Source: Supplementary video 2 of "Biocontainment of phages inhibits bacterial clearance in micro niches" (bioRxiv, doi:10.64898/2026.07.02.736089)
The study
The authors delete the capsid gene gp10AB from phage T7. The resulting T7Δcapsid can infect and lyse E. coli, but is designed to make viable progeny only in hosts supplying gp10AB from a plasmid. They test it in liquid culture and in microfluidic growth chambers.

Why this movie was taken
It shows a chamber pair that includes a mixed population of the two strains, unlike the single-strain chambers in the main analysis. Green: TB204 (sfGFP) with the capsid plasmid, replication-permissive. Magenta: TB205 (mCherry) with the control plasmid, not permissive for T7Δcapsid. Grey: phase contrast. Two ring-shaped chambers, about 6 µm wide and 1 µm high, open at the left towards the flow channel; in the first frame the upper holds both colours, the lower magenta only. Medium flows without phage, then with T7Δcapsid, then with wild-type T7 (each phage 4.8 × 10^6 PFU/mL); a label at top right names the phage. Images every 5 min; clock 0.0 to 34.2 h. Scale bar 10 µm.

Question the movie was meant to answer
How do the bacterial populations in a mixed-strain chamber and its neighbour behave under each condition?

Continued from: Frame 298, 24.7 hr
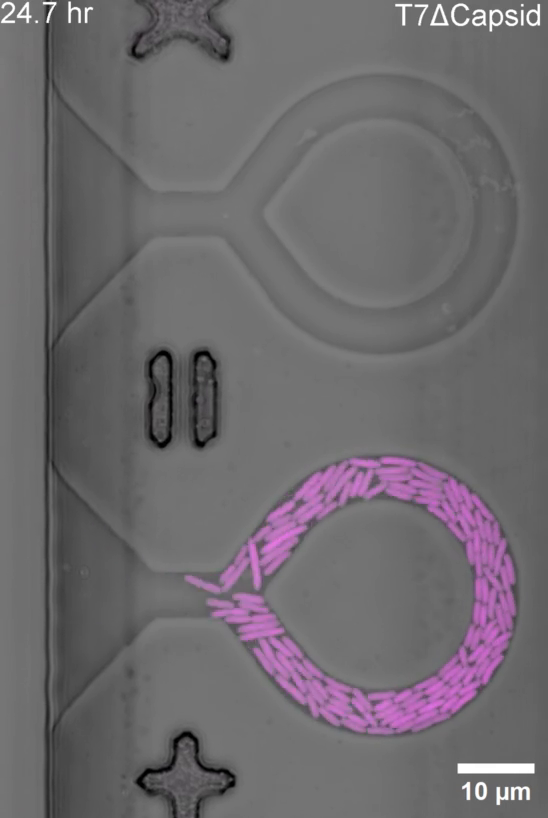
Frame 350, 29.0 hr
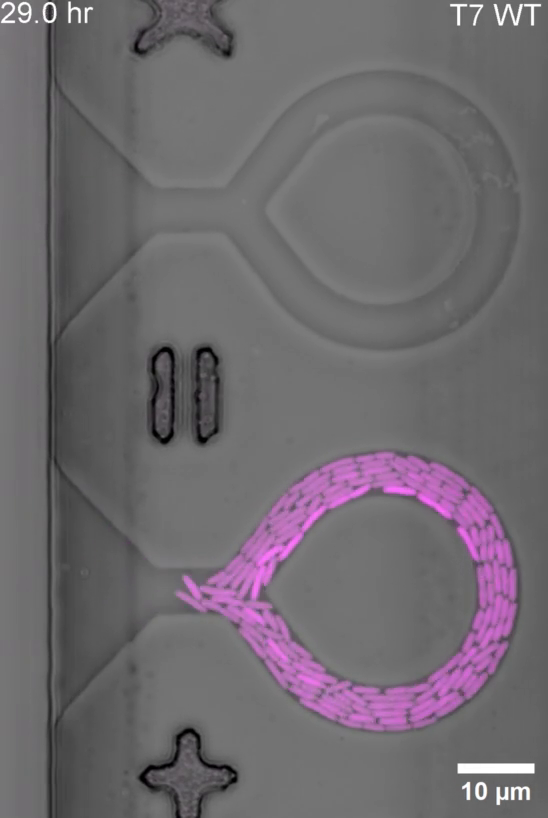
The TB205-only population keeps growing and exporting cells after the supply switches to wild-type T7, whose label appears at 26.8 h. The upper arm, loose at 24.7 h, is packed by 25.4 h, and cells fill the neck by 26.1 h. At 27.2 to 27.3 h the mouth and adjoining parts of both arms thin, costing about a fifth of the cell area, and they refill by 27.6 h with rods tilted across the ring. The speed of refilling resembles the earlier export episodes. By 28.2 h the arms have realigned and a plug of cells spills into the funnel. It has gone by 29.0 h, leaving intact rods fanned at the mouth.

Wild-type T7 carries its own capsid gene, so one infected TB205 cell should release infectious progeny. More than two hours without a killing wave suggests that no burst has yet spread, but cells infected within the last T7 cycle would still look intact. The mixed chamber took about four and a half hours from its phage label to mass lysis, so this delay is not evidence of resistance.

High-mCherry cells line the inner wall by 28.2 h, probably as relatives; similar cells preceded any phage, so they need not signal infection. The mixed chamber stays empty.

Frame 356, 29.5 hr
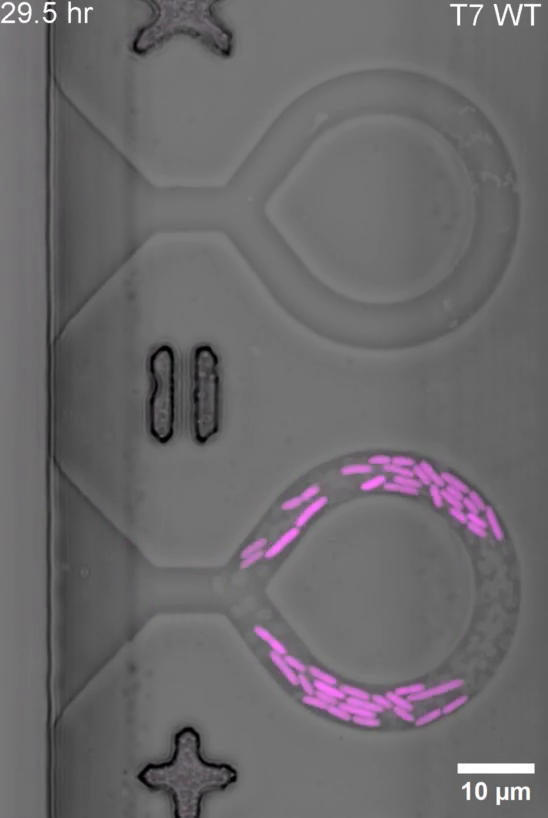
Wild-type T7 is now lysing the TB205-only population, starting deep in the ring. The far side loosens at both ends by 29.1 h, then loses nearly all its cells within one 5-minute step. Pale, mottled residue stays where they lay, probably burst envelopes that have released their mCherry, so this is lysis in place rather than a sliding plug. The earlier clearances in this chamber left smooth gaps.

Such synchrony suggests that one or a few unseen earlier bursts infected many neighbours together, so these cells were probably already infected while looking intact at 29.0 h.

Losses then slow until 29.4 h. By 29.5 h most cells around the mouth and adjoining upper arm vanish, some leaving rounded pale bodies. This is probably a second round, about 20 minutes after the first and so roughly one T7 cycle later, though flushing may contribute near the exit. Remaining cells barely grow or spread into the free space, as expected if T7 has shut down host functions.

TB205 is therefore susceptible to T7, so its long survival under T7ΔCapsid fits failed amplification rather than resistance.

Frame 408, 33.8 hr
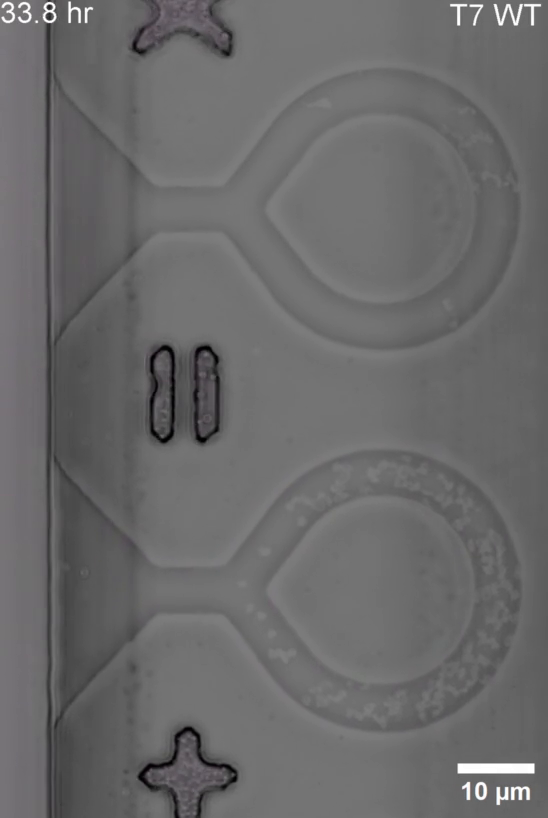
Wild-type T7 finishes off the TB205-only population. Most of the remaining cells along both arms vanish between 29.5 and 29.7 h, and the last mCherry cell is gone by 30.0 h, about three hours after the wild-type label appeared. Pale residue now lies along both arms where the last clusters stood, so most of those cells burst in place and released their mCherry. Near the mouth a few rounded pale bodies remain, probably burst cells whose walls no longer hold their shape; flushing may have removed others.

Nothing regrows through 33.8 h, hours in which a surviving lineage should have become visible, so no resistant cell held the chamber. In other work T7-resistant mutants are rare, so a population this small would probably contain none. The residue settles into clumped strands and then hardly moves, probably sticky envelopes and DNA with no growing cells left to push them out. The mixed chamber also stays empty.

TB205 thus survived about 20 hours of T7ΔCapsid supply but not wild-type T7, consistent with capsid supply limiting spread, although one chamber cannot exclude chance in phage entry.

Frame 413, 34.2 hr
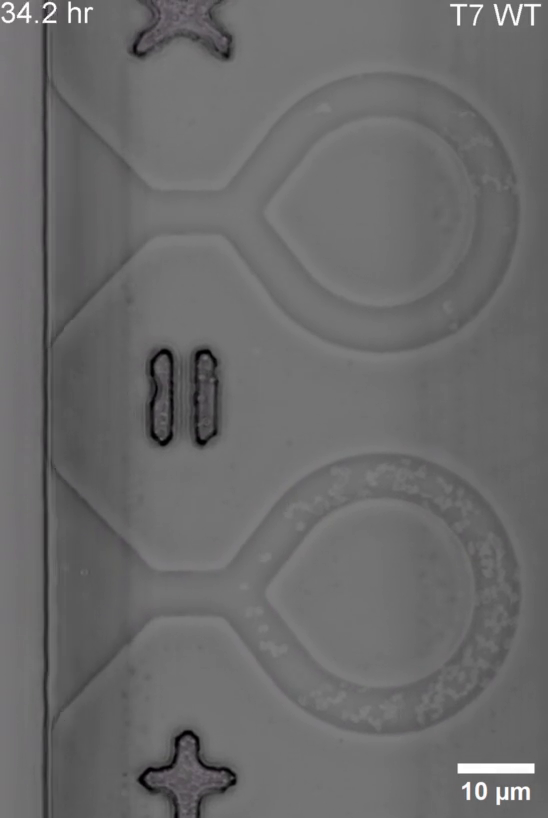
Neither population changes over these last 25 minutes, and both chambers end the movie without any visible living cells. No sfGFP or mCherry cell appears, and the residue of the lysed TB205 population keeps the same clumps along the ring. Its small shift is shared by the chamber walls, so it is stage drift rather than cell movement. Without growth to push debris out, and probably with little flow inside the ring, this material simply stays.

The absence of regrowth about four hours after the last TB205 cells vanished, roughly four generations at the hourly doubling seen earlier, strengthens the case that no dividing survivor remained, though a dormant cell hidden in the debris cannot be excluded.

Taken together, the pair fits T7ΔCapsid spreading only where TB204 supplies capsid, killing TB205 beside it but not the neighbouring TB205-only population. Phage released from the mixed chamber was probably diluted by the channel flow, and any that reached TB205 next door should have been unable to amplify.

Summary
Each chamber holds a self-renewing *E. coli* population: deep cells divide about hourly, reseed the lanes downstream and push siblings out of the mouth. T7 can lyse both strains, but T7ΔCapsid should yield virions only in TB204, which supplies gp10AB. Without phage, both populations grew and exported cells, sometimes losing a quarter of their area at once, while TB204's share fell and later recovered, probably through lineage drift. The T7ΔCapsid label appeared at 6.8 h. The mixed population thinned around 9.8 and 10.5 h, but the gaps were smooth and both strains regrew at the phage-free rate, so this was probably mechanical export. Mass lysis then emptied the deep ring by 11.4 h, leaving mottled residue. The TB204-rich upper patch followed at 11.5 h, and no cell remained by 12.1 h. The TB205-only population kept refilling after its losses for about 20 hours. The wild-type label appeared at 26.8 h, deep lysis began around 29.1 h, and no TB205 cell remained by 30.0 h. Nothing regrew by 34.2 h.

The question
The movie answers clearly how this pair behaved, but only partly why. Both populations grew without phage (0.0 h). Under T7ΔCapsid, both strains in the mixed chamber died (11.3–12.1 h), while the TB205-only neighbour persisted (24.7 h). Wild-type T7 then eliminated that neighbour (29.1–30.0 h), so TB205 was susceptible. This fits permissive TB204 amplifying phage that kills adjacent TB205, without lysis spreading through the population next door. The companion movie makes chance phage entry a less likely explanation: all nine TB204 chambers emptied under T7ΔCapsid, between about 9.5 and 15 h, while all nine TB205 chambers lasted until wild-type T7. The mixed case itself rests on one chamber here, and the frames do not show which cells released virions, whether phage reached the neighbour during T7ΔCapsid supply, or whether isolated dead-end lyses occurred.

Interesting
First, mass lysis began deep in both rings, hours after each phage arrived. Deep cells may stay long enough to finish infection, while cells near the mouth leave first. I am fairly confident of the pattern, less of the cause. Labelled phage and different neck lengths or flow rates would test it.

Second, in the mixed chamber cells of both strains outside the deep arc died later: most of the TB204-rich upper patch burst at 11.5 h, and a TB205 cluster beside the mouth lasted until 11.6 h. Position therefore probably matters more than strain, although some mouth cells may have been flushed. I am moderately confident. Timing lysis of single infected cells, with fluorophores swapped, would test it.

Third, wild-type lysis left clumped residue for about four hours, whereas most residue in the mixed chamber vanished in one 5-minute step at 12.1 h, together with the last long TB204 rod. A pulse of flow probably swept both out. I am confident of the timing, less of the cause. Tracer beads and replicate chambers would help.

